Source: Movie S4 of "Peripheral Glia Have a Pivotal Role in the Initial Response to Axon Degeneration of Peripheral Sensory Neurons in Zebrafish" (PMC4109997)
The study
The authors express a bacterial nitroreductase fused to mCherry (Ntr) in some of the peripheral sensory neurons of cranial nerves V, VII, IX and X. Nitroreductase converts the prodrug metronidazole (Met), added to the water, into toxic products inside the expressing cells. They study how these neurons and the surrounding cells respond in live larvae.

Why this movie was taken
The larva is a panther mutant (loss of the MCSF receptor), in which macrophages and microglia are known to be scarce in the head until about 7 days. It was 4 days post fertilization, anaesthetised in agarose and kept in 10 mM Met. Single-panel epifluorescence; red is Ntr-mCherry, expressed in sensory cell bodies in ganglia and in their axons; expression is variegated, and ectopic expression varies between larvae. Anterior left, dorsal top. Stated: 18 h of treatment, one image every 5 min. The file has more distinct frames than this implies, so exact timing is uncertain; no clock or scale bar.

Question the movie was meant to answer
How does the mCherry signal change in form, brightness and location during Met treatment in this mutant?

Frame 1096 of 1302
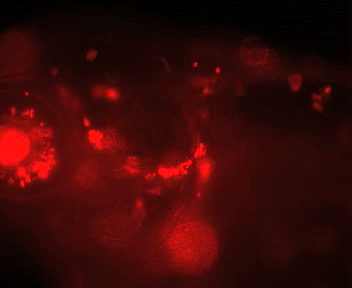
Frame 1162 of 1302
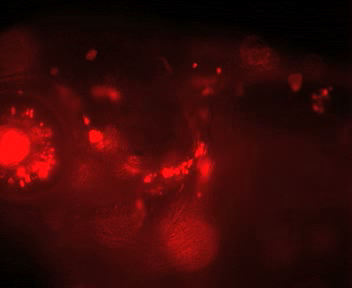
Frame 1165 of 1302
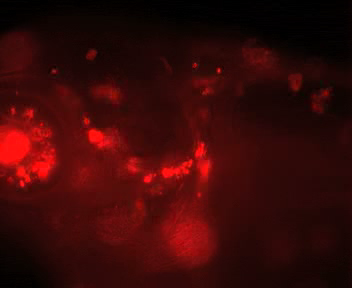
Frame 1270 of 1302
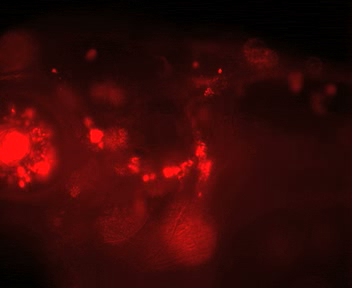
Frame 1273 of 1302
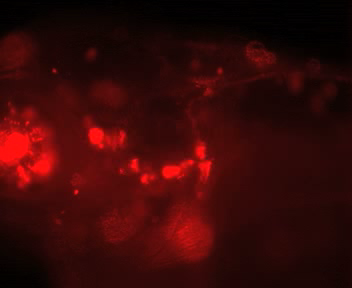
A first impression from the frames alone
A debris piece leaves the dying ganglion, then dips and comes back. A compact piece separates within about 5 to 10 minutes and moves headward and ventrally while nearby clumps hold still. Later it dips ventrally and returns, fully once and about halfway near the end, changing shape. To-and-fro movement does not fit simple drift. A phagocyte handling debris or an elastic tether would explain it. Macrophages are expected to be scarce here, so ensheathing glia (related work, PMC4749159) or another resident cell are candidates, but no carrier is labelled.

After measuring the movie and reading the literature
Debris leaves a dying ganglion, then shuttles locally
In one fish with few macrophages, one lump of dying-neuron debris separated from a ganglion, dipped a few pixels and came back while three reference spots held still; what moved it was not tested and cannot be told from this movie.

What moved the debris was not tested: no carrier is labelled, there is one panther movie, and the foxD3 movie is too crowded to test glia. What follows concerns one piece in one larva.

The piece is real. The second ganglion clump below the ear bulges headward at frame 1105, and by 1111 a compact lump stands apart. Bright area appears on the piece side as it leaves the clump, with the sum within about 3%, which suggests the lump came from the ganglion. The intensity test is less clean: the piece side gains about twice what the clump loses, in a saturated image. With a new image about every six frames, detachment took about 5-10 nominal minutes.

At frame 1195 the piece drops 3.7 px for one image and is about 88% back by 1213. A first measurement of 5.4 px was inflated because a tail stayed behind and was split off. Three references, the clump, a bead and a ventral spot, moved 0.25 px or less, and no focus change occurs there. Drift is ruled out and focus is unlikely. The second dip peaks at 1288 and returns about halfway, but its start follows a refocus. During its return the clump also grows a lobe, so the neighbours are no longer quiet.

A cell handling the debris would explain the reversals. A tethered, collapsing dying cell would too: the tail stays by the bead chain while the head dips. I put these at about 50% and 40%. In the wild-type movie a lobe leaves a ganglion clump and rejoins it, and a punctum goes to and fro, so local shuttling is not peculiar to panther. A crude tracker found no excess of movement in panther.

Fig 6E shows stills of panther treatment, and its legend says no other motile cells are seen around axons or ganglia. The text says debris was still phagocytosed in panther and proposes satellite glia. The event is unreported in what I read, but foreseen in kind. Panther reduces macrophages at this age rather than abolishing them, so a leftover macrophage is allowed. Lateral-line work shows clearance can proceed without leukocytes and Schwann cells, and csf1r-deficient fish keep poorly phagocytic skin metaphocytes.

Verdict: observation confirmed, with a smaller dip than first measured and a caveat on the second; cause open. The deciding test is panther larvae with glial, macrophage and neutrophil reporters imaged at the piece.

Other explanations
1) Passive mechanics, a blebbing or collapsing dying neuron with an elastic membrane or axon tether, about 40%. For: the tail fixed at the bead during both dips, return towards the same position, clump reshaping at 1291-1300. Against: repeated dips with quiet intervals, which is weak evidence. Not excluded.
2) Focus or z movement read as xy movement, about 7% for dip 1. Against: no focus step at 1192-1201 and neighbours unchanged. It does contaminate the onset of dip 2.
3) Whole-animal drift or codec artefact, about 3%. Against: drift <=0.3 px, and the displaced position holds over stored frames 1195-1198.
4) Carrier identity, if there is one: satellite glia (the paper's inference for panther), a residual macrophage (panther reduces rather than abolishes them), or a neutrophil (the S2 and S3 movies show mpx:gfp cells around the ear, in another genotype). None was tested.

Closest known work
Nearest: PMC4109997 (source, opened in passages): same movie; debris clearance continues in panther and glia are proposed. Left as new: only the measured short shuttle of one debris piece.
PMC4749159 (opened, first 12,000 characters): same ablation, RNA-seq at 2 and 5 h; restates that debris phagocytosis depends on glia; no debris tracking in the part read.
PMC3780720 (opened in passages): zebrafish lateral-line axotomy; losing leukocytes prolongs clearance, losing leukocytes plus Schwann cells restores it near control; differs in nerve, injury and no soma debris.
PMC7237208 (opened in passages): csf1r-deficient fish lose most mononuclear phagocytes but keep motile, poorly phagocytic skin metaphocytes; no neuron ablation.
PMC4553390 and PMC4073275 (abstract openings only): microglia or macrophages clearing ablated neurons in zebrafish.

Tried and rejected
Drift: rejected by registration. Focus change as the cause of dip 1: not supported. An automatic spot tracker to compare debris mobility between movies confuses nearby spots; taken at face value it gives panther no excess mobility (14 of 62 tracks moved >5 px at frames 1051-1261, against 18 of 43 in wild type and 16 of 59 in foxD3). It does recover this piece as the largest late panther range (22 px, inflated by starting on the clump edge). A faint granular patch near x 75, y 180-192 also seems to shift ventrally, but it is near compression-block contrast and crosses the refocus, so it was not counted. Searches for debris shuttled by glia, neural crest, neutrophils or epithelium returned no match in titles and openings.

